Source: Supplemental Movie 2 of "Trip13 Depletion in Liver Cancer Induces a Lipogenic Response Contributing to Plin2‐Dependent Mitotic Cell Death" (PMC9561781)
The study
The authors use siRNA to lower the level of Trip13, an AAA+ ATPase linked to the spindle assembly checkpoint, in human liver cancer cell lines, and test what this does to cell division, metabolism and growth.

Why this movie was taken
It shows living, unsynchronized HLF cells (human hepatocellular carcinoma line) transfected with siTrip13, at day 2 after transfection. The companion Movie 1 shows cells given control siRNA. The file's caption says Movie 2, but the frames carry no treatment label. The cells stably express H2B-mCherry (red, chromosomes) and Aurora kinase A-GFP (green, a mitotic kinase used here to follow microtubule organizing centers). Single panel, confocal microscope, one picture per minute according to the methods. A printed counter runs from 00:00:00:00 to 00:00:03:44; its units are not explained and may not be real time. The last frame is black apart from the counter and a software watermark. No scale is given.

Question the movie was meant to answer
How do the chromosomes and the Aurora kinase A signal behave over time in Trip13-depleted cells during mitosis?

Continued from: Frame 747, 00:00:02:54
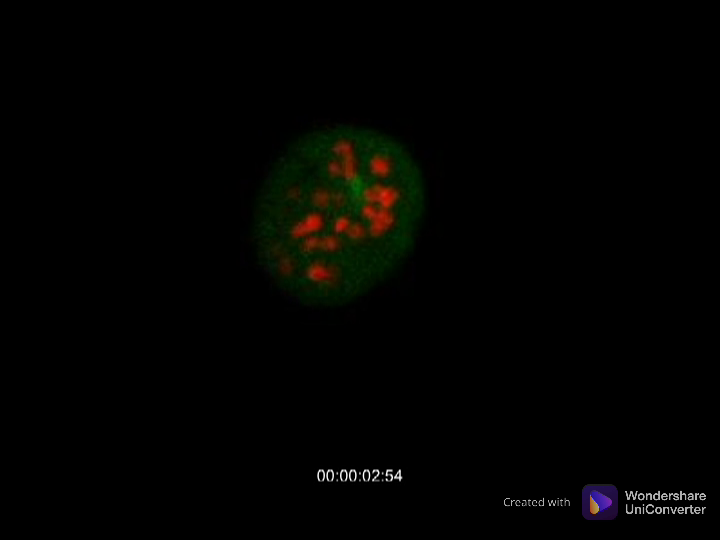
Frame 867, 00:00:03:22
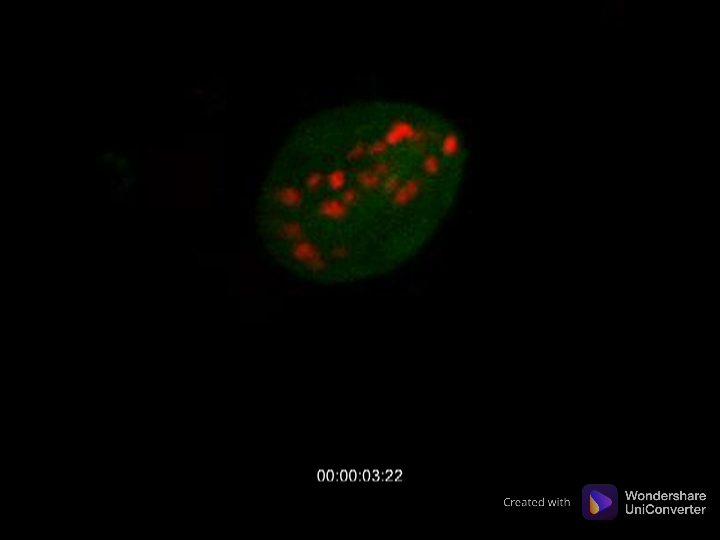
The cell is still in prometaphase, with its chromosomes scattered along a lengthening body and its spindle poles still shifting. Aurora A first marked an upper pole and a lower one near the cortex together, and then a narrow oblique haze joining them, probably kinase on spindle microtubules, while H2B-mCherry chromosomes formed long arcs beside it. A faint third focus appeared midway along this haze, for a picture or two while the lower pole was still visible. The lower pole then left view, and two small, sharp foci, one against the upper cortex and one mid-cell, shone together for many pictures, with chromosomes lying beyond the mid-cell focus. A third pole is therefore likely. In other arrested human cells, chromosome scattering and spindle rotation are followed by extra poles and separated centrioles (PMC3149067), but a cell that started with extra centrosomes would look the same.

Both foci then faded, probably by defocus. The cell became oval, with one chromosome at its cortical tip, but no furrow or paired chromatin masses formed, so this is not anaphase. The diffuse Aurora A, only slowly dimming, likewise gives no sign of mitotic exit.

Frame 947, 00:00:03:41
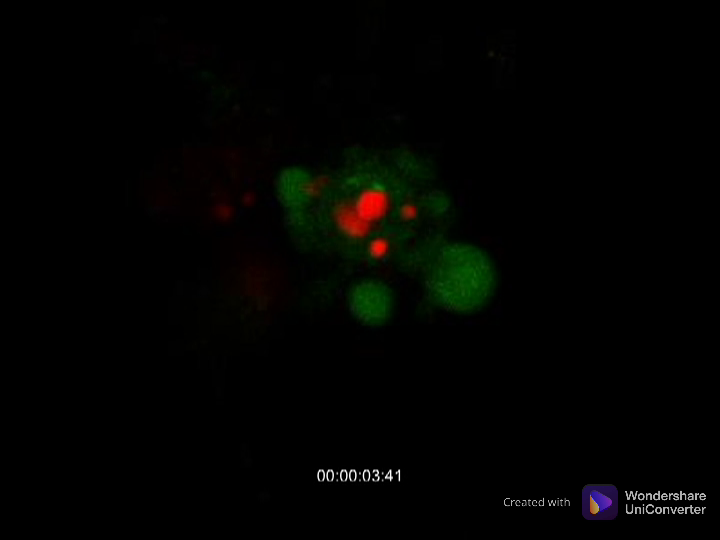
The cell is dying directly from prolonged prometaphase, most likely by apoptosis. While still oval it showed two sharp Aurora A foci and, in one picture, a fainter third at the opposite edge, which supports an extra or fragmented pole. It then became round with chromosomes still scattered, its foci faded and small bulges roughened its surface. Within a picture or two its H2B-mCherry chromosomes collapsed into a few smooth, compact masses, and the cell broke into rounded blebs. The main masses slipped from view for a while and returned, because the optical plane moved through the blebs rather than because the chromatin was lost.

In other arrested cells, progressive loss of Mcl-1 acts as a timer for apoptosis (PMC6120658), and caspases can cleave ROCK1 and drive actomyosin blebbing; that probably happened here, although no caspase is reported. Blebs that retain diffuse Aurora A suggest intact membranes, favouring apoptosis over lysis.

No anaphase, furrow or re-formed nucleus appeared, so death without division or slippage is the best reading. This fits sustained checkpoint arrest rather than premature anaphase, but one cell cannot separate Trip13 loss from phototoxicity.

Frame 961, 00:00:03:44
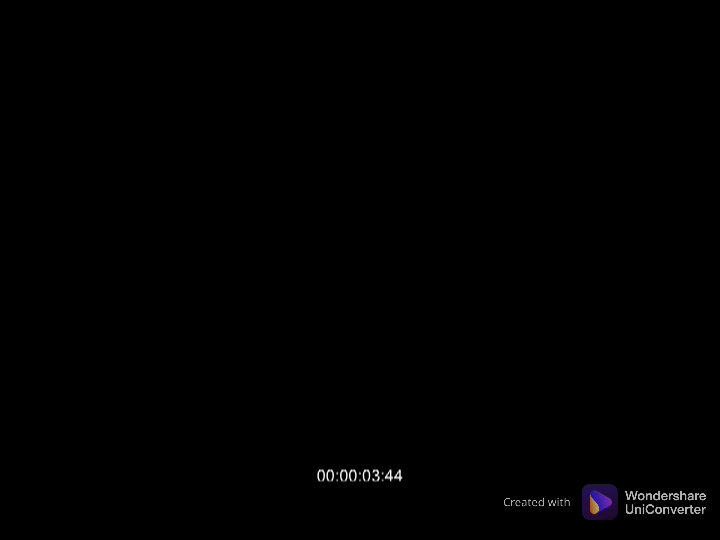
The dying cell is still blebbing when the recording ends; the black last frame is the end of the file, not loss of signal from the cell. Its largest bleb lost its round shape and moved closer to the body, while the lower one became elongated and dimmer. Such rapid remodelling suggests that actomyosin still has ATP to work with, and the retained diffuse Aurora A argues against lysis, so both favour apoptosis.

The H2B-mCherry chromatin stays collapsed in one elongated mass and a small round body; fainter fragments come and go, probably through the optical plane. Beside the main mass, two Aurora A spots become linked by a short streak, perhaps a spindle-pole remnant with kinase still on residual microtubules.

Overall, this cell built poles, never aligned or separated its chromosomes, and died in mitosis. The counter advances one step per picture, so at one picture per minute it spent about three and a half hours in prometaphase. The cell in the companion control movie formed a plate and entered anaphase after about 33 pictures. The contrast fits prolonged checkpoint arrest after Trip13 loss, but one cell of each kind cannot prove the cause; more cells and rescue are needed.

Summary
A dividing cell builds a two-poled spindle, and unattached kinetochores normally block anaphase until every chromosome is attached. The HLF cell began in late prophase with Aurora A enriched in its nucleus (00:00); this excess spread out as the envelope broke down (00:01 to 00:03). It gathered its chromosomes around one visible Aurora A pole while rounding (00:07 to 00:28). Foci on opposite sides, seen together by 00:50 and again at 01:23 and 01:45, argued against a monopolar spindle. H2B-mCherry chromosomes then regrouped repeatedly around the poles, as at 01:14 and 02:35, while the spindle rocked and turned, but no metaphase plate, anaphase or furrow appeared. Faulty or unstable attachments probably kept the checkpoint signalling. Late in the arrest the cell showed three Aurora A foci; its chromatin then collapsed and it blebbed (from about 03:30), most likely by apoptosis. It was still blebbing just before the black final frame (03:44). Times are the printed counter, shortened; it advances one step per picture and rolls over at 60. With one picture per minute, as the methods state, it reads as hours and minutes, giving about three and a half hours of prometaphase.

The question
The movie answers partly. It shows clearly what one cell did: its chromosomes condensed but never aligned or separated, and stayed scattered around the poles (00:56 to 03:28) until death. Aurora A marked one, then two and finally probably three poles, with spindle haze at times (02:42, 03:10). Its diffuse pool jumped about 1.6-fold near 01:16, probably a change in recording settings, then dimmed slowly as H2B did, which suggests bleaching or defocus and not the loss expected at mitotic exit. The companion control cell, filmed from early mitosis, formed two poles and a plate and entered anaphase after about 33 pictures. The contrast fits sustained arrest, not premature anaphase. It does not show that Trip13 loss was the cause: treatment comes from the caption alone, knockdown and checkpoint proteins are not measured, only one cell of each kind is followed, and phototoxicity is possible. Several cells per condition and siRNA-resistant Trip13 rescue are needed.

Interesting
The arrest itself is informative. In other human cells, acute Trip13 loss delays anaphase, but after many hours Mad2 becomes trapped in its closed form, the checkpoint fails and cells leave mitosis early (PMC6195577). A long arrest at day 2 after siRNA may therefore mean that some Trip13 or open Mad2 remains, or that another defect keeps kinetochores unattached. Measuring Trip13 and Mad2 conformation, and inhibiting Mps1, would distinguish these.

Chromosomes sat behind or around the poles (00:56 to 02:42). They may lack plus-end transport or stable two-sided attachment, or sister chromatids may have separated during the arrest. In other cells, such scattering is followed by spindle rotation, extra poles, and death or exit (PMC3149067), much as here, but it usually follows a period of alignment, which this cell never reached. I am fairly sure of the misalignment, unsure of its cause. Volume imaging with kinetochore, centromere and Mad2 markers, plus CENP-E staining, would help.

A third Aurora A focus appeared late (03:10 to 03:26). Prolonged arrest may have fragmented a pole, or the cell may have carried extra centrosomes. Confidence is moderate for three foci and low for their identity. Live centrin and pericentrin markers, followed from mitotic entry, would separate the two.

The cell died from prometaphase without visible slippage (from about 03:30). Mcl-1 decline, a known timer of death in mitosis (PMC6120658), could have triggered caspases; apoptosis is likely, the mechanism a guess. A live caspase reporter, caspase inhibition and stabilized Mcl-1 would test it, and lower light exposure would test phototoxicity.

